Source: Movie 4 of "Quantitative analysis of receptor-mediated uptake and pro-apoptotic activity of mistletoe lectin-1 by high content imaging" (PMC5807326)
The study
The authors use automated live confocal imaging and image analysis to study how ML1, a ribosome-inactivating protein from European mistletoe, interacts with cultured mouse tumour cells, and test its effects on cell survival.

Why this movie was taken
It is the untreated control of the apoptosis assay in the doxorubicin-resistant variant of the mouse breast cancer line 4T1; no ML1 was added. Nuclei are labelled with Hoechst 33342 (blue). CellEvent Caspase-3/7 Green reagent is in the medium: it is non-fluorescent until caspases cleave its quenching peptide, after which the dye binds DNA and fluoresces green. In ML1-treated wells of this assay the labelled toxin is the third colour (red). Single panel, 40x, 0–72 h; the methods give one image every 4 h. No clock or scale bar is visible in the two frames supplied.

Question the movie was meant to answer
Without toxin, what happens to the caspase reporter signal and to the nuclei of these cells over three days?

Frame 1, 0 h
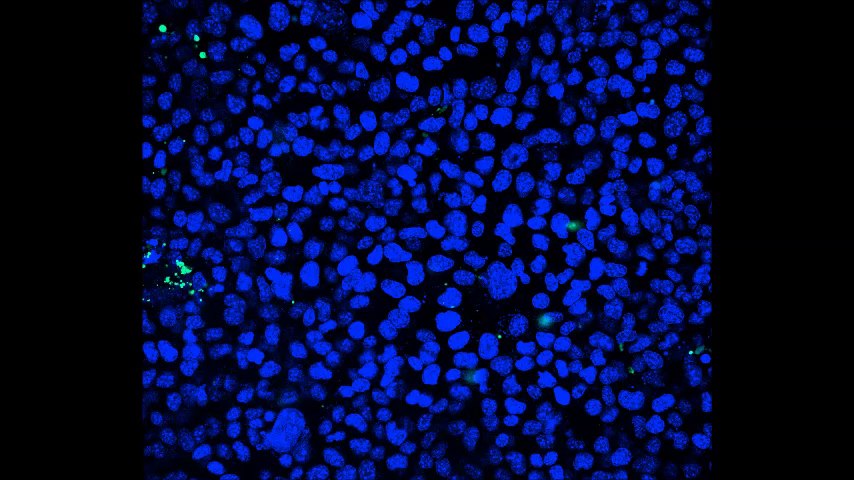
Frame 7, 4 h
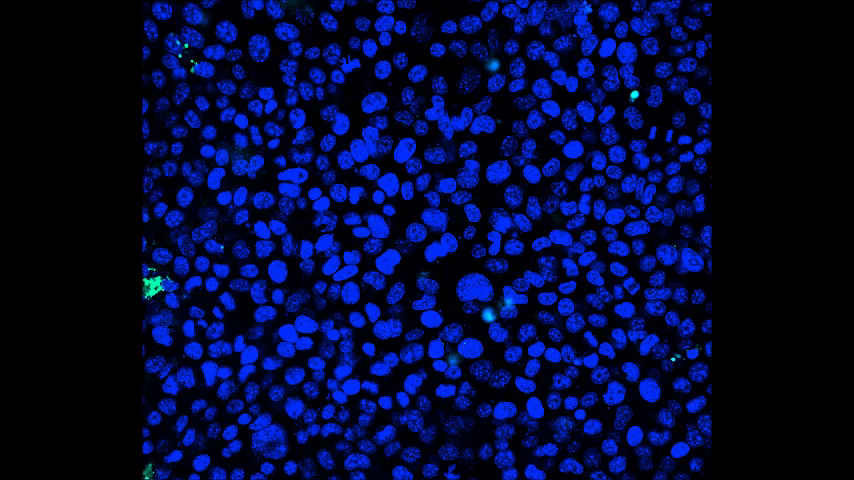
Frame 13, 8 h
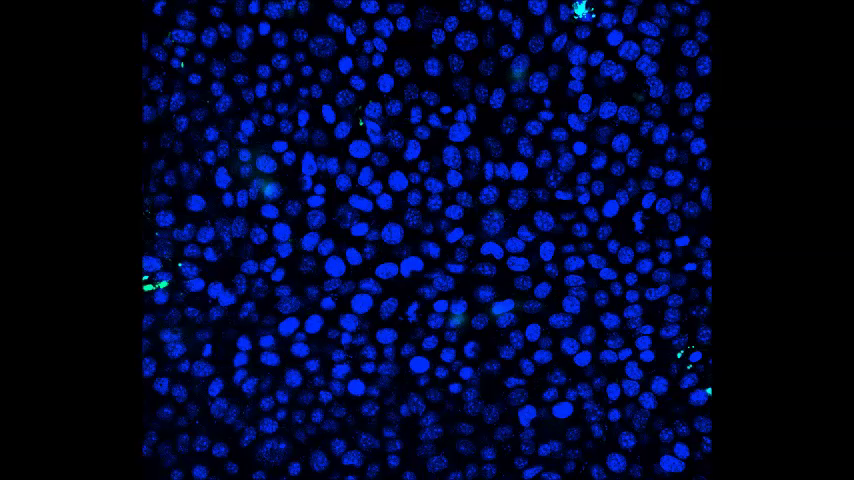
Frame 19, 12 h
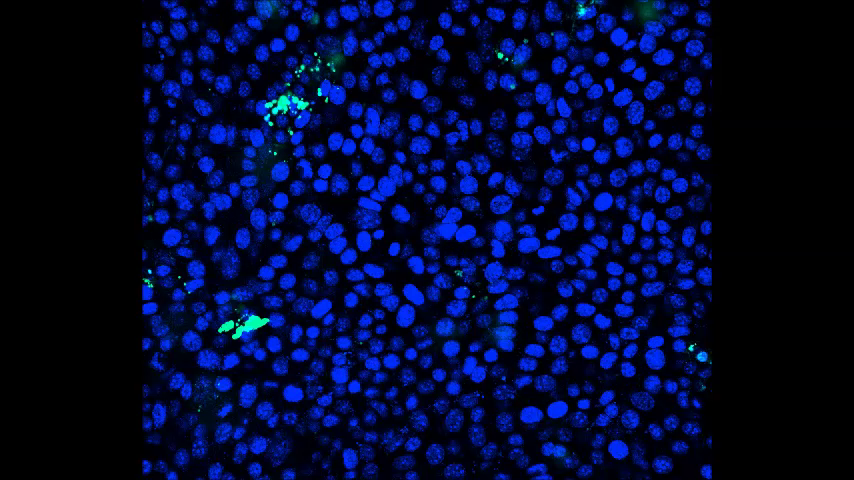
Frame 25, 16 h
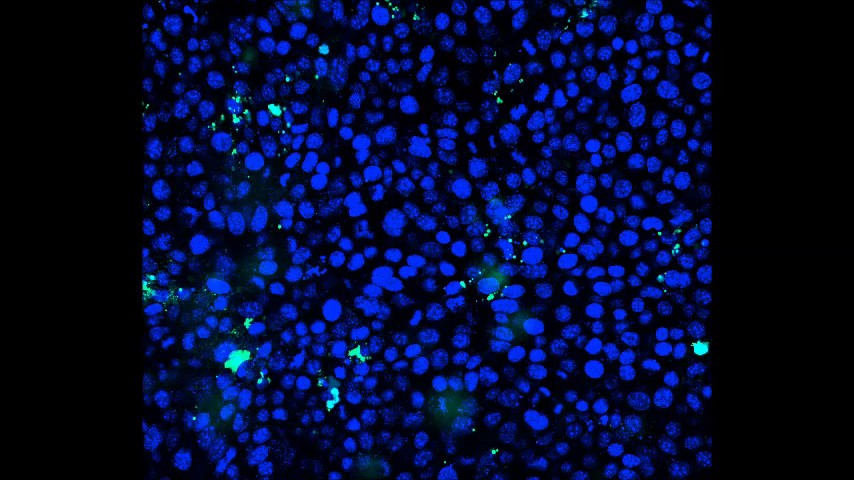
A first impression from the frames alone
Hoechst-bright nuclei become scarce over the same period as the caspase wave: dilution, or selective loss of dye-retaining cells?. Seen: at 0-20 h very bright, smooth nuclei lie among dim, speckled ones. By 40-52 h most nuclei are dim and speckled and few bright ones remain. Labelled dead material rises mainly between these times. Known: efflux pumps that confer drug resistance can export Hoechst, and Hoechst with short-wavelength light can damage DNA. Inference: low-efflux cells may take up most dye and die preferentially, leaving a high-efflux population; the control death would then be partly dye-driven selection. Uniform bleaching, dilution by division, cell-cycle state and display saturation are simpler alternatives.

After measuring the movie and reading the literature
Bright nuclei fade; selective loss not seen
In one untreated well of drug-resistant mouse breast cancer cells the blue DNA stain fades about fourfold between 20 and 72 hours; nuclei that could be followed fade too, and nothing measured shows that the bright cells were the ones that died, although a modest excess of deaths among them cannot be ruled out.

What cannot be tested comes first. There is no pump inhibitor, unlit well, dye-free nuclear marker or raw data, so the cause of the fade stays open. At 24-48 h, when green haze covers the field, few nuclei can be followed (13-73 per interval), and none was followed from 20 to 72 h.

The observation holds. The movie has 19 distinct images. Median nuclear Hoechst is 143 at the start and 135 at 20 h, then 107, 56 and 30 at 24, 40 and 72 h. Nuclei above 150 go from 39% at 20 h to under 1% at 40 h. Green material peaks at 32 h and then falls, while Hoechst keeps falling.

If bright cells simply died, survivors should keep their brightness. They do not: in non-overlapping windows 25 of 26 nuclei followed over two to four intervals dimmed, with practically no chance chains. Single-interval matches dim in 12 of 13 intervals; in 9 of 13 more than mismatching can explain. The bright tail relative to the median remains. Among 2,684 nucleus observations, 117 turned green by the next image, in 5.5%, 3.9% and 3.7% of the dim, middle and bright thirds. Bright nuclei were retained about as well as dim ones before 48 h and better afterwards.

Some measurements go the other way. Two of the 24-36 h intervals are compatible with no dimming; one later interval shows slight brightening. At f61-67 bright nuclei were retained less than dim ones (0.12 vs 0.21), and in two small chains bright nuclei dimmed more. The fate test excludes a planted threefold risk but not firmly one below about twofold; the histogram test sees only near-complete removal of the bright class. So selection as main cause is unsupported, while a weak added selection is open.

On cause I can only infer. Staining was a short 10 nM pulse. In CT26 the dividing control loses stain and the toxin-treated well keeps it to about 40 h, which fits dilution there. In 4T1-Res the toxin well also dims although nuclear count falls, so division is probably not the whole story. Efflux is plausible but the near-flat first 20 h speaks against it, unless hidden by saturation. Fig S7A shows bright and dim nuclei in both parental and resistant 4T1, so the mixture does not mark resistance.

The paper plots the control death (Fig 8C) and suggests caspase level or nonspecific proteases. Time-limited nanomolar Hoechst staining is published (PMC11468280). This is ordinary fading in one well; whether Hoechst plus light adds to control death is untested.

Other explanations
Selective death of Hoechst-bright cells as the main cause of the loss: about 4%. Pure selection predicts no dimming of survivors; 25 of 26 chained nuclei dimmed. A weaker selection added to the fade: about 10%, not excluded. Planted 3x risk (half the events misplaced) gives AUC 0.57 [0.52-0.63] and is excluded; 1.5x and 2x give ranges touching the observed interval. The histogram test is less sensitive: removing 60% of the brightest 30% moves p90/p50 only from 1.68 to 1.62, 90% to 1.45. The AUC below 0.5 may reflect debris or dying cells out of plane and is not read as protection. | Dilution by division: contributes in CT26 probably: dividing control 86 -> 38 after 2 h with count 30 -> 41-53, toxin-treated CT26 85-95 from 2 to 40 h under the same exposures (one well each, cell movement uncontrolled). As sole cause here about 12%: tracked nuclei dim, but that they did not divide is inferred from matched position and area, not checked. | Pump efflux as main contributor: about 15%, untested. Against: median changes little in the first 20 h (143 -> 135; ML1 well 120 -> 112), when efflux after a pulse should be strongest, though saturation could hide it. | Bleaching alone: same early-plateau objection. | Focus/acquisition: contributes probably (0.78 then 1.05); shared steps between the two wells not significant (r 0.52, p 0.15, n=9). | Debris masking: no significant relation in 7 of 7 intervals.

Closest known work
Nearest, opened in passages: PMC11468280, low-nanomolar Hoechst live imaging; 3.5-7 nM stained cells for 3 days but counts fell from about 84 h; phototoxicity not excluded above 4x. Same: time-limited Hoechst detectability at nanomolar dose. Differs: RPE cells, dye left in medium, 4x. PMC6123973 (opened, passages): Hoechst efflux varies by cell type, verapamil sometimes needed; endpoint staining. PMC5381900 (opened, passages): Hoechst at ug/ml slows proliferation and kills K562; much higher dose, no selection of dye-low survivors shown. PMC3599614 (opened, passages): no Hoechst toxicity in neurons over 6 h. PMC11491560 (search result only, not opened): P-gp in doxorubicin-resistant 4T1. Left as new: only per-nucleus numbers for this one movie; no new phenomenon.

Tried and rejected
Whole-image registration failed in the first interval (166, -258 px shift); small fitted shifts with chance counts used instead. Zero-shift retention gave two intervals against my reading and was repeated with fitted shifts. Splitting bright/dim on starting intensity suffers regression to the mean. The claim that the same nuclei were followed from 20 to 72 h was dropped: chain tests give n=0 across f31-49 and f61-109. ML1 4T1-Res after f49 has too few green-negative nuclei. CT26 overlays clip near 255 at time zero. The source paper was read before the later tests, so these were not blind to it.

